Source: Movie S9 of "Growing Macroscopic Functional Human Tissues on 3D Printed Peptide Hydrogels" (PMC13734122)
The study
The authors 3D-print hydrogels from a synthetic self-assembling peptide called K2 and use them as scaffolds on which to grow human pluripotent stem cell-derived tissues, including heart and neural tissue.

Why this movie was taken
It is part of the tests of cardiac tissue on the scaffolds. Cardiomyocytes differentiated from human pluripotent stem cells were seeded onto the surface of a printed hydrogel and loaded with the calcium dye Fluo-8 (green, brighter when calcium rises). The view is a single fluorescence channel showing a curved region of a plus-shaped printed scaffold, the broad green band crossing the frame. The black strips above and below the image are padding. No drug or stimulation is mentioned. No clock or scale bar is visible in the frames supplied; the frame interval, playback speed and days in culture are not given.

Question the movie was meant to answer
What does the calcium signal of the cardiomyocytes do over time, and how does it compare between different places along the printed curve?

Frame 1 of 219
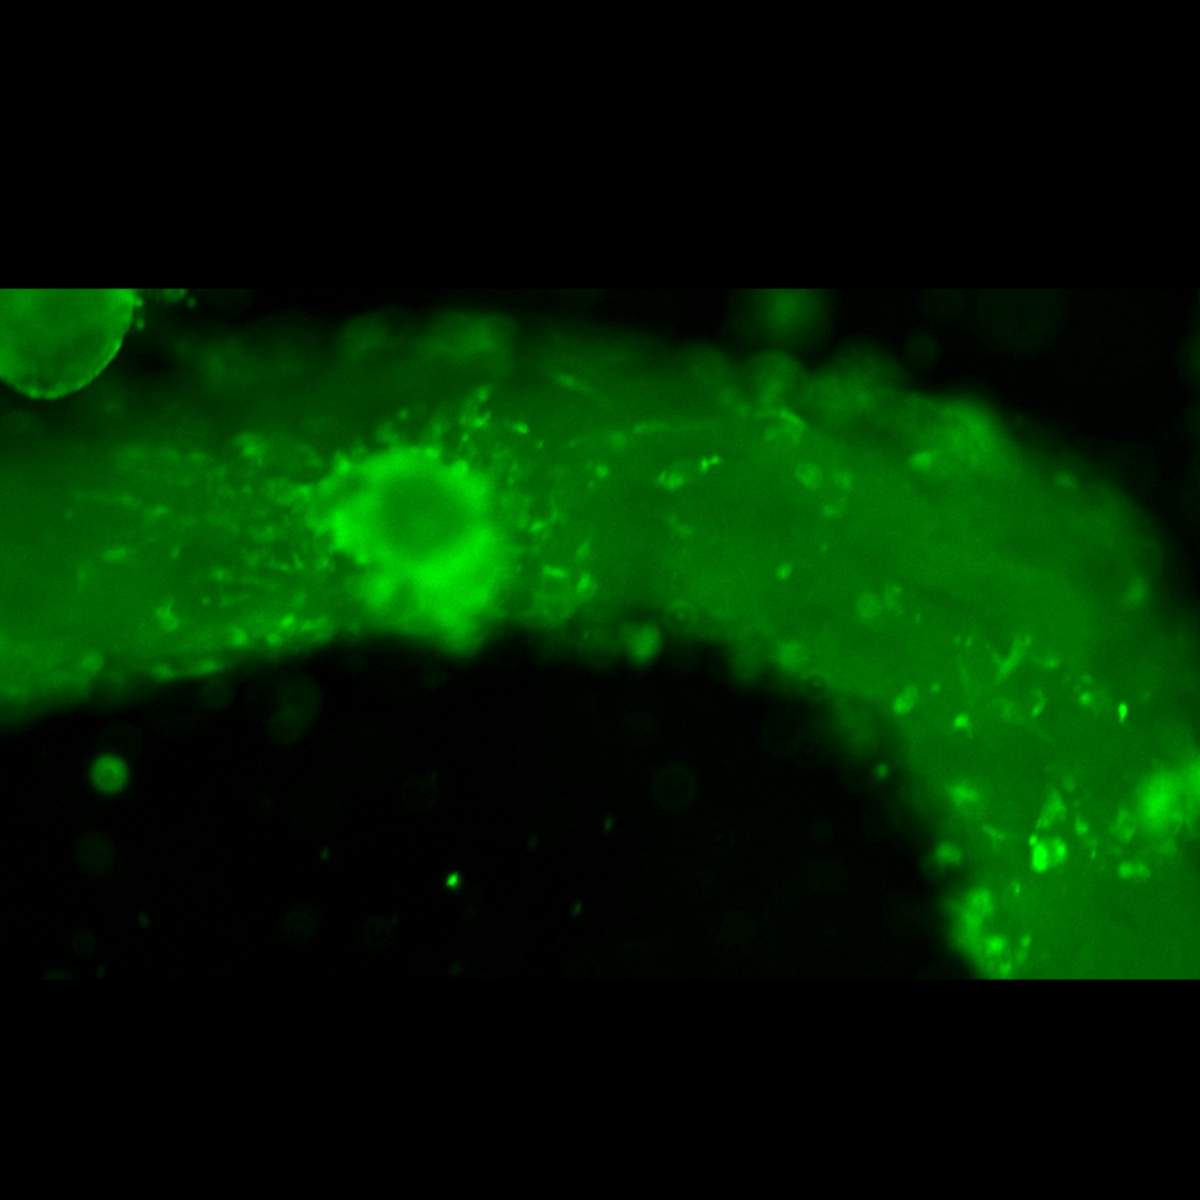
Human stem cell-derived cardiomyocytes have settled on the curved peptide hydrogel, and Fluo-8 reports the free calcium in their cytoplasm. In such cells generally, an action potential opens L-type calcium channels, and the entering calcium triggers ryanodine receptors to release more from the sarcoplasmic reticulum. The rise activates the myofilaments; SERCA and the sodium-calcium exchanger then clear it. These immature cells often fire spontaneously, and gap junctions can carry excitation from cell to cell. With no stimulus mentioned, the movie asks whether calcium cycles on its own, and whether distant parts of the curve rise together, in sequence or independently.

The cells are distributed unevenly. A dense, ring-like cluster dominates one stretch, probably a seeded aggregate, with small elongated cells or processes fanning out around it, as if cells had spread from it. Around the bend, cells are sparser: some are elongated or branched, suggesting adhesion, while others are rounded and may be poorly attached or dying. The diffuse signal between them probably mixes out-of-focus cells with dye held in the gel, so gaps between bright cells need not be electrical gaps.

One frame cannot separate resting from peak calcium: the cluster's brightness may reflect thickness or dye loading. This is the baseline for judging change.

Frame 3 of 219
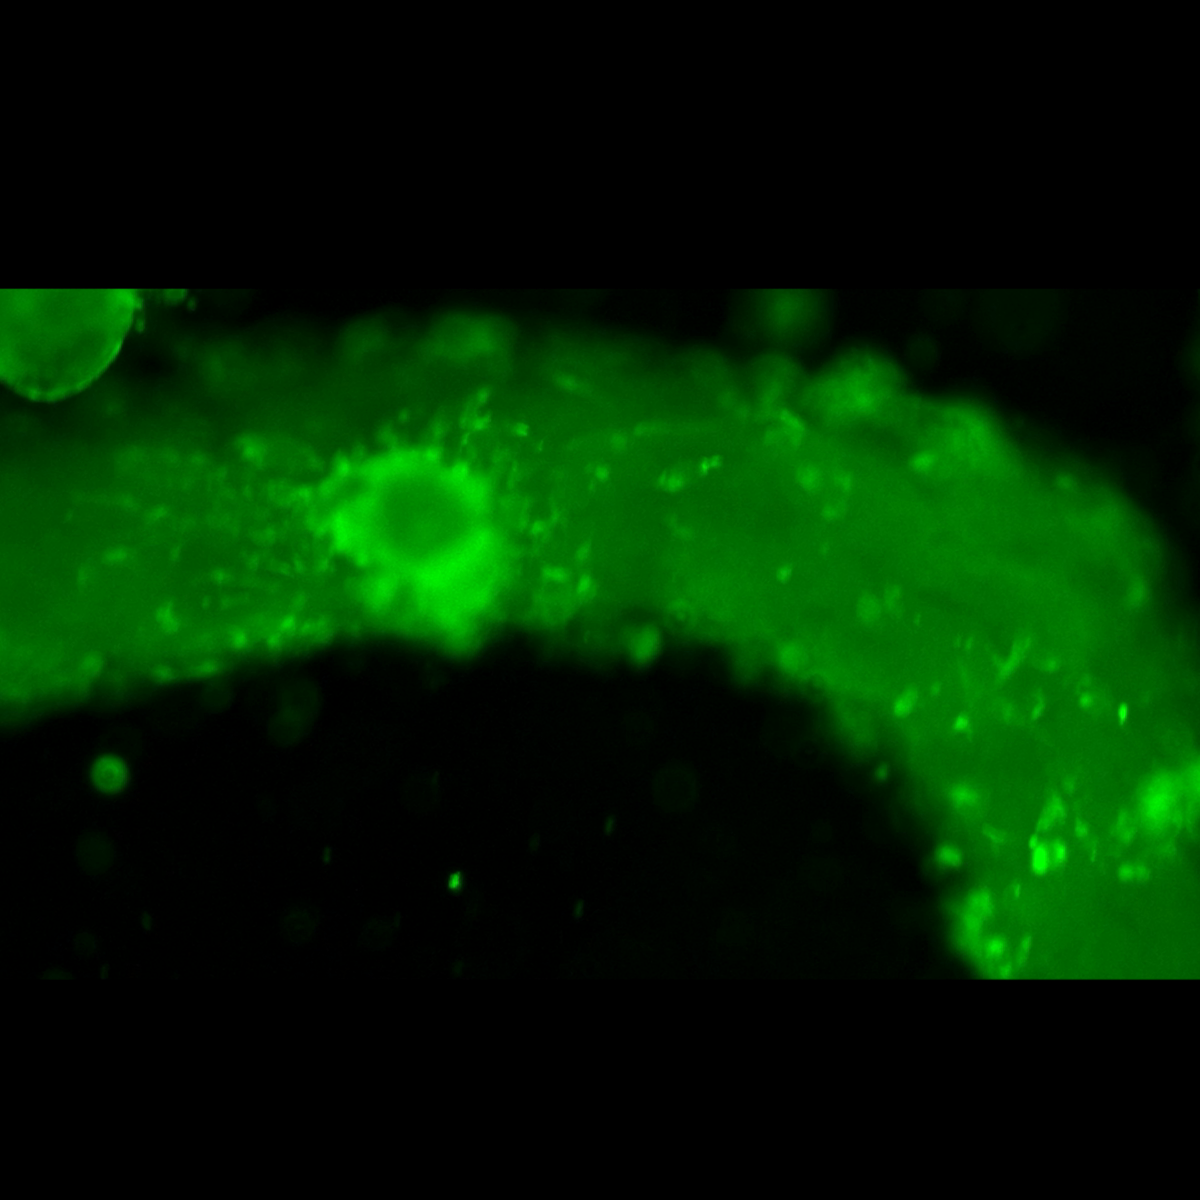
Cardiomyocytes on the outer edge of the bend have begun a calcium rise with no stimulus mentioned. A rounded, out-of-focus mound of cells there is at baseline through frame 2, then is nearly half again as bright by frame 3, and the cell layer farther round the outer rim brightens by almost a third at the same time. A step this abrupt fits the upstroke of a transient, in which calcium entry through L-type channels triggers sarcoplasmic reticulum release; dye loading or bleaching would be much slower. The scaffold and its attached cells also shift together by a small fraction of a cell width and soften slightly, perhaps from contraction or settling, but that is too small to explain the brightening.

The ring-like cluster and the small bright cells on the surface do not visibly brighten, so their brightness probably reflects thickness, dye loading or sustained calcium. The active region is therefore not the brightest one. The mound and rim may be coupled, but this frame step cannot show which fired first, and one rise does not establish a rhythm.

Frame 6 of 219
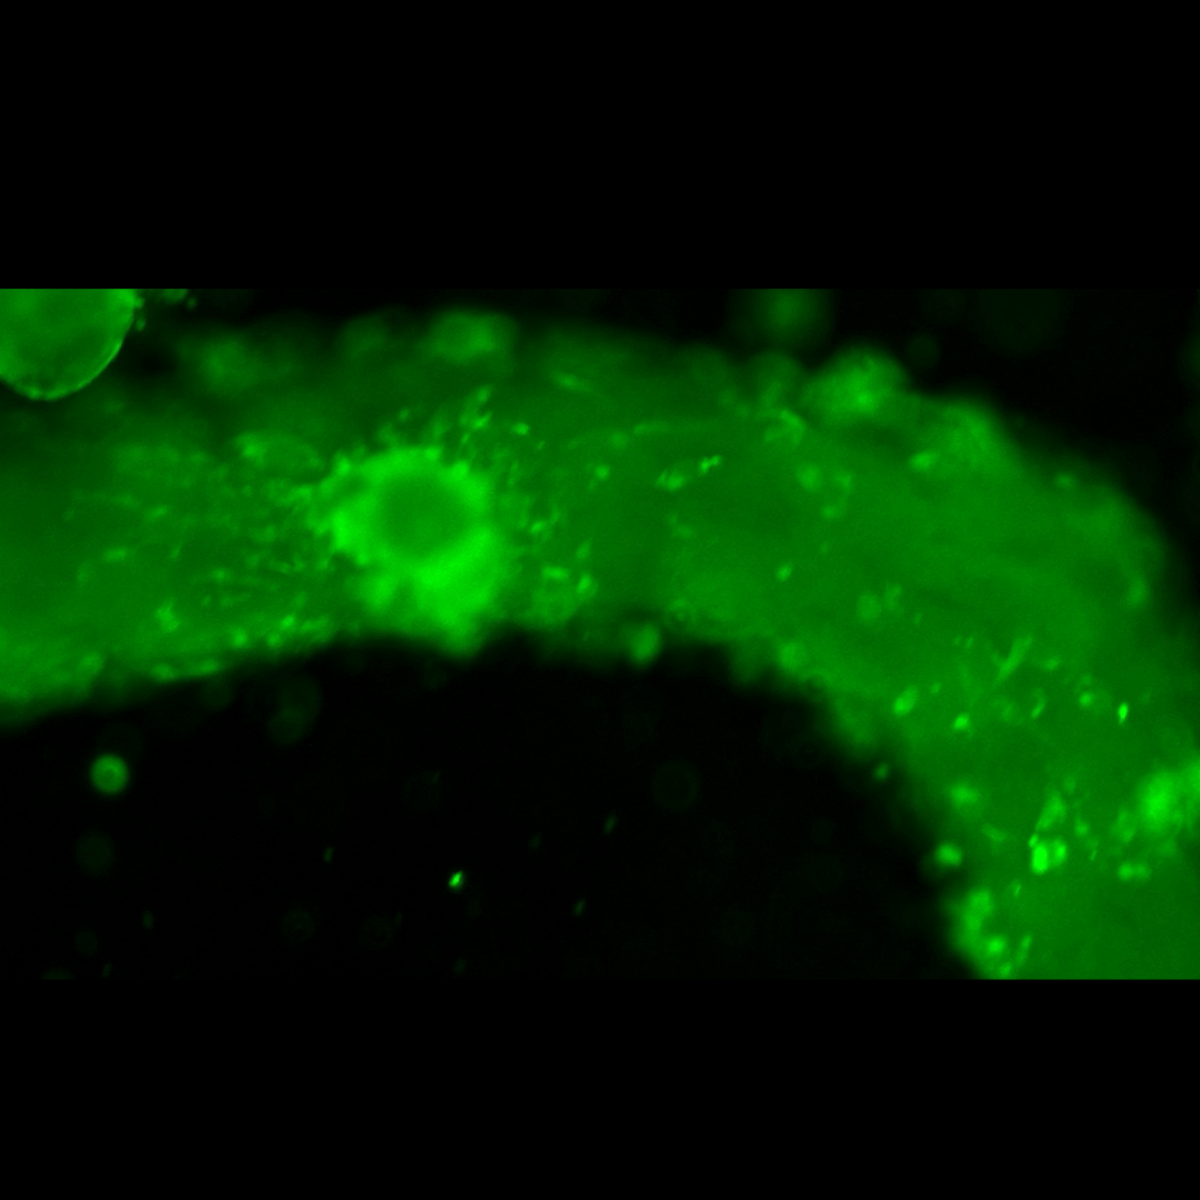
The calcium rise now involves the arm on the far side of the ring-like cluster, so the activity is not confined to the bend. Cardiomyocytes there are still near baseline at frame 4. By frame 6 the layer along the inner edge of that arm is clearly brighter, as are blurred mounds on the outer edge near the cluster. The mound on the bend, which rose first, is still elevated, so the two regions overlap in high calcium but start a few frames apart.

That order fits excitation passing through gap-junction-coupled cells from the bend toward the far arm, but two pacemaking groups firing with a delay could look the same. Only a repeated lag would favour conduction. Small cells in the arm barely shift as the signal around them rises, which argues for calcium rather than movement into focus. The cluster changes much less, so whether it carries the signal is unclear.

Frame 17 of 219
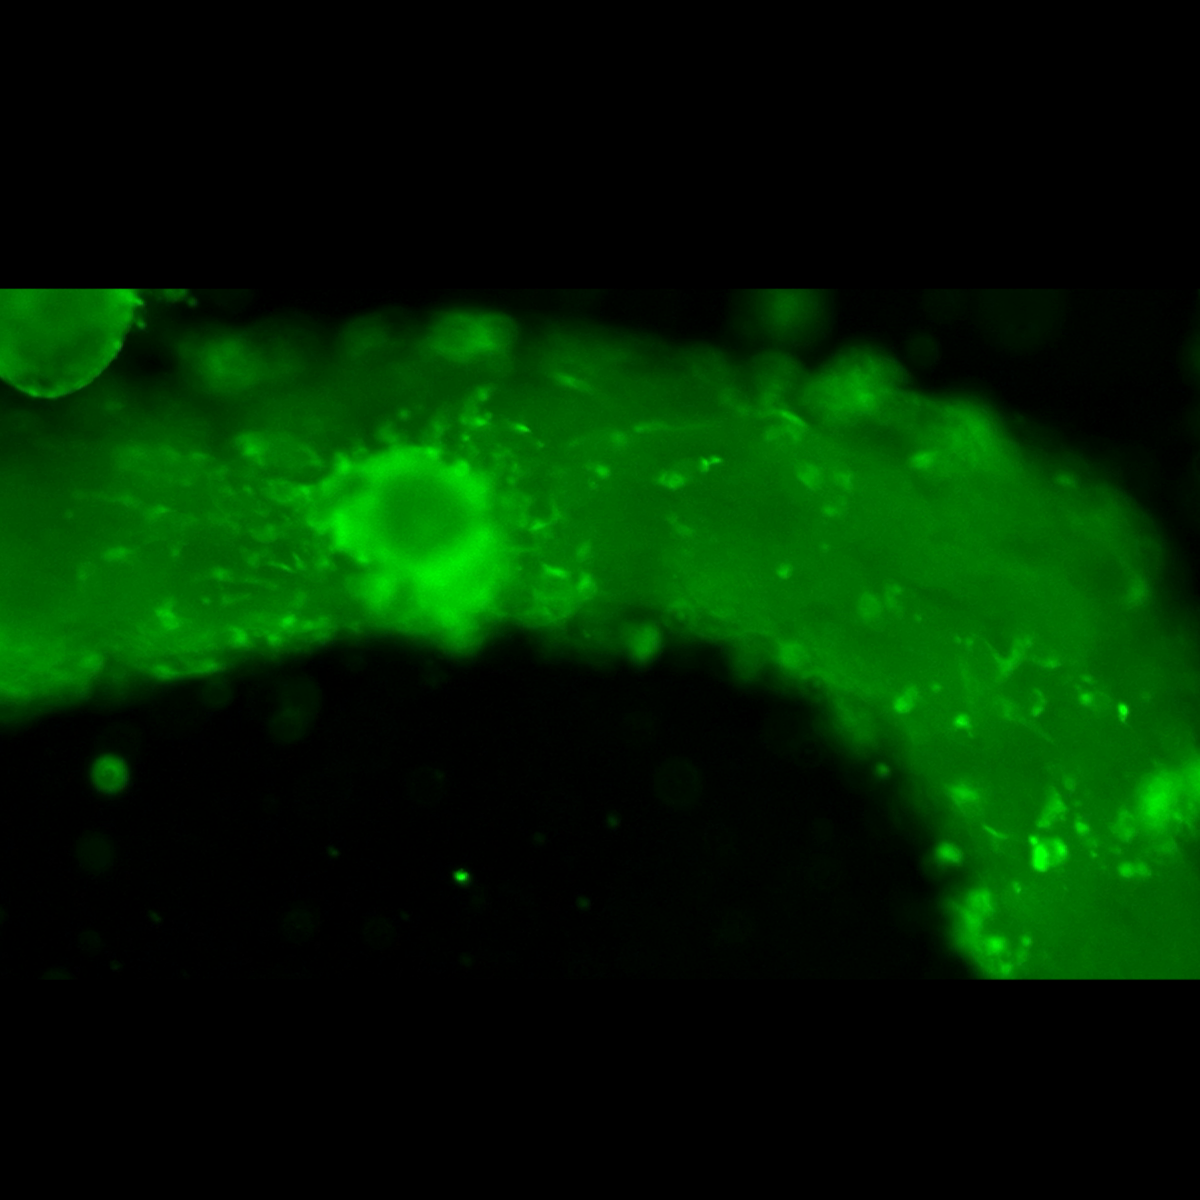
The cardiomyocytes around the bend are now clearing calcium, the recovery phase of the transient. The layer around the outer rim and across the bend leads the decline, having lost about half of its rise or more by frame 17. The outer mound kept rising to about frame 10, held to 13, and has only begun to fall. The movie refreshes only every three to four frames, so the rim's abrupt upstroke is no better timed than that; its fall is already clearly slower. A fast rise and slow fall fit abrupt sarcoplasmic reticulum release followed by removal through SERCA and the sodium-calcium exchanger, though dye binding also slows the apparent decay. The far arm peaks at about frames 14 to 16 and remains near peak at 17, so its recovery has barely begun.

The tissue also shifts. The whole scaffold drifts back after its small jolt at the first rise, while a loose round cell beside it barely follows. From about frame 13, a branched cell on the bend narrows into a sharper Y, and thin processes there and beside the ring-like cluster come into better focus. Contraction pulling or tilting the surface could do this, but the loose cell also changes sharpness, so settling or a focus shift could too. No second calcium rise is visible yet, so rhythm remains untested.

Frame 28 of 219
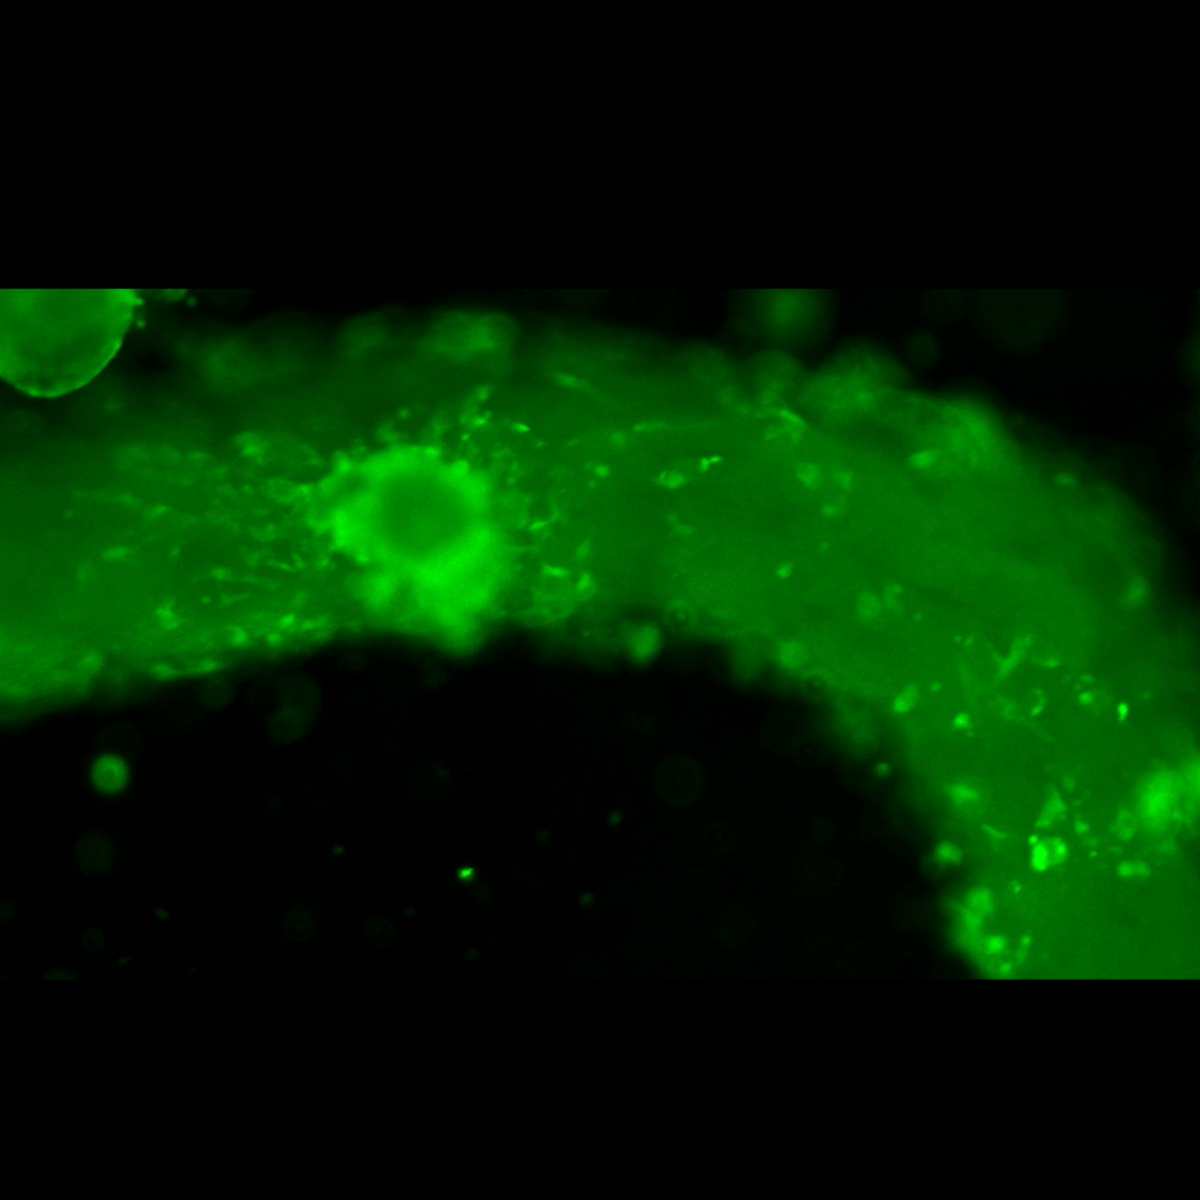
Cardiomyocytes in the far arm are now clearing calcium too, so the recovery that was uncertain there at frame 17 is plain. Their Fluo-8 signal declines smoothly through frame 28, both in the layer along the inner edge and in the blurred outer mounds near the cluster, while the bend continues a smaller fade. The arm rose later and is still falling after most of the bend's decline, consistent with a similar transient running behind. This fits continued calcium removal by SERCA and the sodium-calcium exchanger, which the frames cannot separate.

The ring-like cluster barely dims, so uniform bleaching is an unlikely explanation. Its steady signal could be bound dye, sustained calcium or thickness masking a small transient.

The branched cell on the bend looks slightly broader again, perhaps as the tissue relaxes, though the loose round cell also changes sharpness, so focus remains a possible cause. No region has fired again: the quiet interval already far outlasts the rise, but rhythm and a repeatable lag remain untested.

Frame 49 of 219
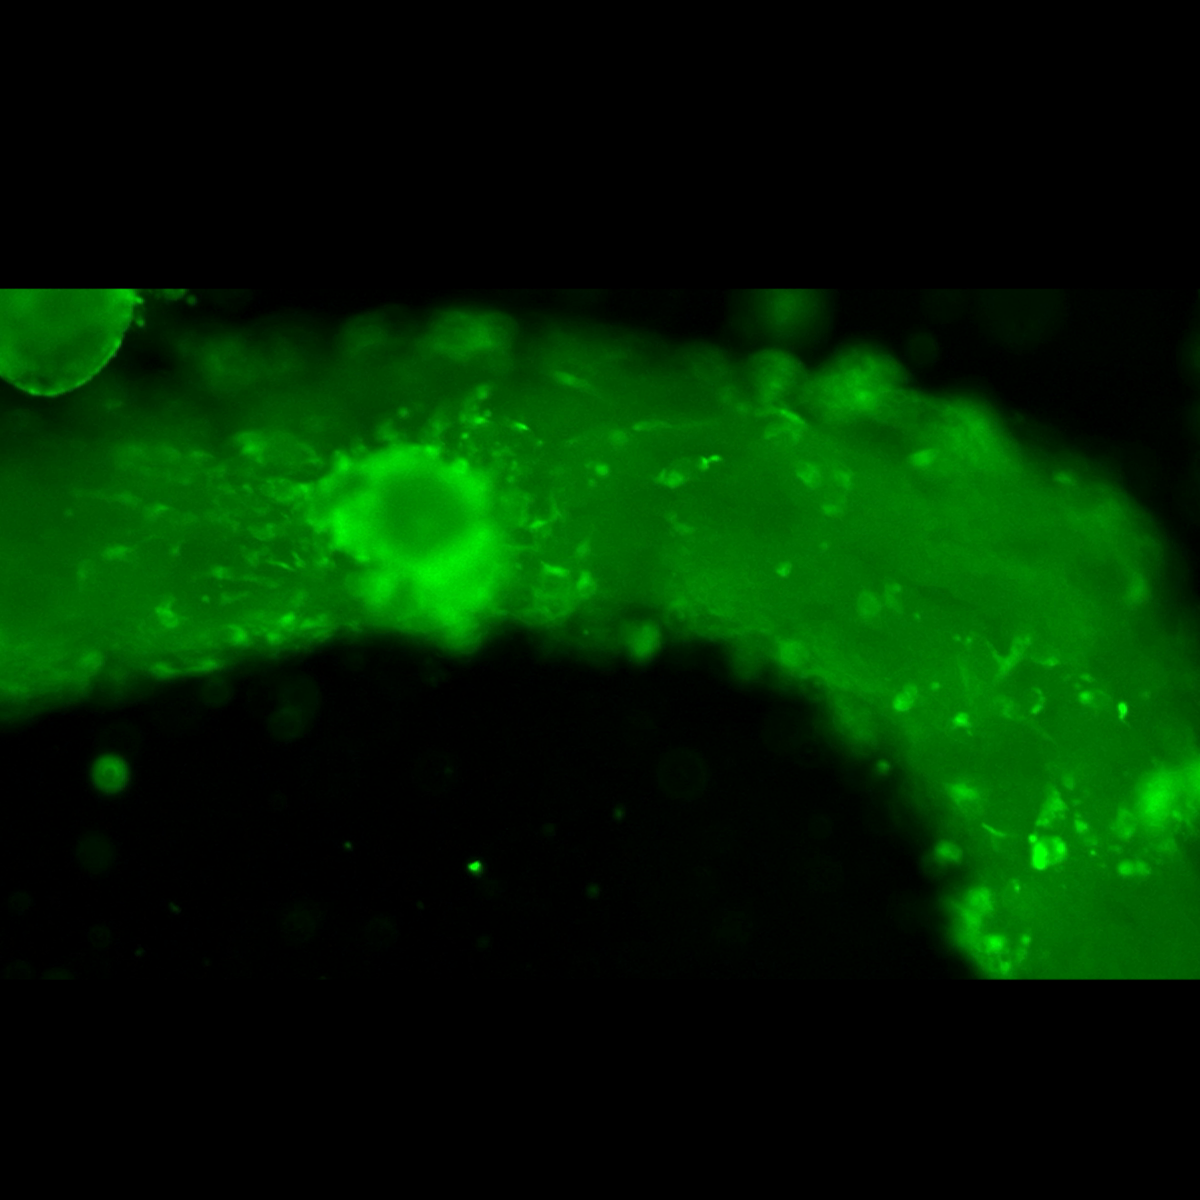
Cardiomyocytes on the bend have fired again, giving the first evidence that their calcium activity repeats without any mentioned stimulus. Recovery continues through frame 46. At frame 47 the layer around the outer rim steps up first, ahead of the lead mound, and by frame 49 the mound and the layer across the bend are strongly bright too. Embedded small cells keep their position and sharpness, which favours a second calcium release. This fits spontaneous pacemaking in immature cardiomyocytes. The two rises are about 44 frames apart, but one interval cannot show regularity.

The far arm is only starting: its outer mounds near the ring-like cluster and a patch beside it are about halfway up at frame 49, while the inner-edge layer farther along has barely moved and is dimmer than at frame 28. The bend leads again, and the rise seems to step along the curve, which strengthens the case for conduction.

One group does not follow this order. A rounded mound touching the lead mound, on the side toward the cluster, brightens by itself between frames 35 and 38, while everything around it is still clearing calcium. It peaks near frame 47 and is already dimming at 49 as its neighbour fires. These cells are probably weakly coupled to the sheet and excite themselves, or are reached by a slow path. The cluster still shows no clear transient.

